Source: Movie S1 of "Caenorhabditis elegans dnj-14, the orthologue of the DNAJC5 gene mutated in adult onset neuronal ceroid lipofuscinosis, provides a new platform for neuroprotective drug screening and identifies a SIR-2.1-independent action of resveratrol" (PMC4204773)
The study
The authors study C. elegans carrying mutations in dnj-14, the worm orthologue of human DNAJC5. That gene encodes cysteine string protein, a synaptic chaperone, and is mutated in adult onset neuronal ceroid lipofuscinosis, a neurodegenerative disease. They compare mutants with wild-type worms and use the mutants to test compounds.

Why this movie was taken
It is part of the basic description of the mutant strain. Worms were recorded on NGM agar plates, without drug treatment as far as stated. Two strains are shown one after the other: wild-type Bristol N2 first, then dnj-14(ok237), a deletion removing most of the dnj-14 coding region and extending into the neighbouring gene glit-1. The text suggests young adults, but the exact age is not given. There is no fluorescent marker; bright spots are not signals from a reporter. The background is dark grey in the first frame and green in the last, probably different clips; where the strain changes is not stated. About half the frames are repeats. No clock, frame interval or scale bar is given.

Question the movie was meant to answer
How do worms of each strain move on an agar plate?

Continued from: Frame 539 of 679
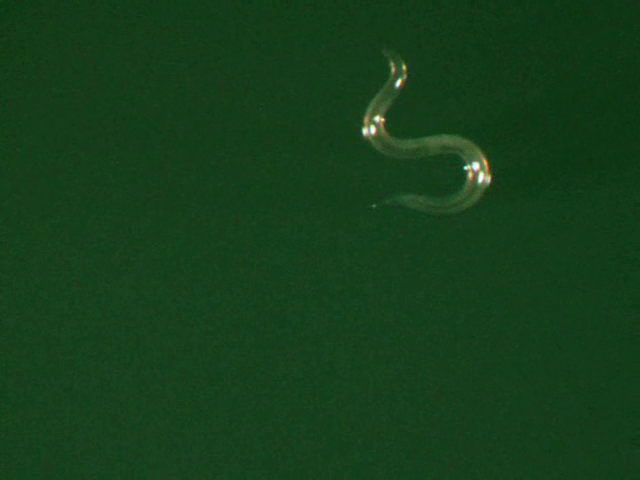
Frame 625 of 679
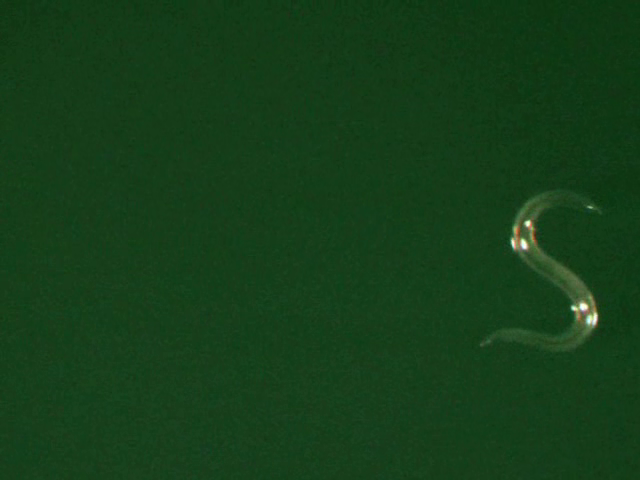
The *dnj-14* mutant reverses again and sustains a smooth backward run. It first continues forward by a few percent of its length while the head swings to one side and then back. The head then withdraws through its own bends, losing them in turn, while the tail advances by roughly four-fifths of a body length at a fairly even pace. The tail forms one deep bend and then another in the opposite direction. Each bend stays nearly fixed on the agar while the body slides through it; the final displacement of the whole worm is mostly plate or camera movement.

Command interneurons probably shifted drive from B- back to A-type motor neurons. The fine whip trailing just before the switch, and the thin posterior body that leads after it, agree with this reading. Alternating muscle contraction can therefore be sustained both ways without DNJ-14. This resembles N2's coordination and argues against a gross defect in this animal, though not against slower crawling or later decline.

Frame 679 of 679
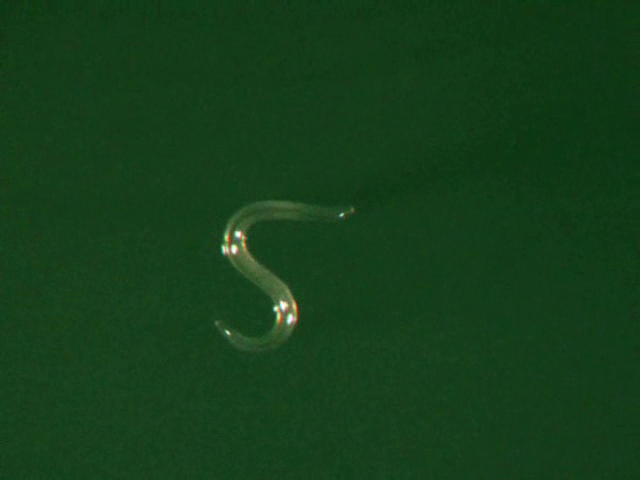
The *dnj-14* mutant continues its reversal through about one full undulation cycle, with no visible switch. Its leading tail lays down two opposite bends and begins to hook into a third. The head withdraws through the two older bends and loses both, so the animal ends in nearly its starting S-shape after sliding back roughly 60% of a body length. Progress is slowest at the start, quickens and then eases slightly. The new bends keep their shape and spacing while the body slides through them, so grip remains good; the large displacement in the first half is the plate or camera.

This repeatable wave probably reflects A-type motor neurons switching excitation and inhibition between sides, with proprioceptive coupling relaying each bend headward. Enough transmitter release therefore persists without DNJ-14 for sustained crawling.

Overall, both strains crawl and switch direction smoothly. Only N2 showed an omega-like turn, but one animal per strain cannot establish a difference, or exclude slower or later decline.

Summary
A crawling worm shortens muscle on alternating sides of successive body regions. From other work, cholinergic excitation and GABAergic inhibition set the sides, stretch-sensitive coupling relays the bends, and command interneurons choose direction. Times are frame numbers, as no clock is given.

The presumed N2 worm crept forward and then reversed by about half a body length (1–83), paused with only its head end bending (83–95), and resumed backing (95–203). A hook at the tail (177) grew into a half-wave reaching about mid-body (203), while the older bends kept their relative places. The worm then made an omega-like turn into forward crawling (203–309).

The *dnj-14* mutant (from 311) crawled forward, paused, and reversed (337–453). It then stopped, bent its head deeply and crawled forward (453–539), and reversed again for well over a body length, completing about one full cycle in the last stretch (539–679). In both animals a thicker, blunter head and a thin, whip-tipped tail support these directions, although highlights sometimes blur the difference. Enough transmitter release evidently persists in this mutant to support crawling.

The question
The movie answers this partly. Both worms crawl by smooth, alternating bends with little slip, and both change direction without kinking or coiling. N2 shows this at 1–83 and 177–309, including the only omega-like turn (203–289). The mutant shows it at 311–381 and 453–625. During sustained reversals both slide by roughly 1% of body length per frame, which is comparable only if the two clips play at the same rate. This mutant therefore has no gross locomotor defect.

True speed, bend frequency and turning rate remain unanswered: there is one animal per strain, no clock or scale, many repeated frames, and plate or camera movement. Later decline cannot be judged. The *ok237* deletion also reaches *glit-1*, so even a clear difference could not be assigned to *dnj-14* alone.

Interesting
First, N2's reversal wave appears to start at the tail tip and spread headward (177–203), and the mutant's reversals do the same (381–453, 563–625). Posterior A-type motor neurons may initiate each half-cycle; in other work A-type neurons oscillate locally during backward crawling (PMC5780044). I am fairly sure of the spread, less sure of its source. Calcium imaging of A-type neurons and muscle, with local silencing of posterior neurons, would test it.

Second, the trunk holds its bends while the head keeps bending, in N2 (83–95) and the mutant (457–485). In the mutant this deep head bend sits between a reversal and a forward run, as in N2's turn but without a closed loop. Head circuits may steer during trunk pauses, and this may not require DNJ-14. I am fairly sure of the decoupling. Higher-magnification tracking with SMD/RMD silencing would help.

Third, some direction changes coincide with plate or camera movement: N2 stopped reversing as the field shifted (about 79–95), and the mutant stopped reversing and turned during another shift (455–481). Vibration could have evoked or altered these, although the reversals beginning near 33, 365 and 557 came without an obvious shift. Confidence is low. Comparing untouched and tapped plates, including touch-insensitive *mec-4* mutants, would separate spontaneous from evoked behaviour.

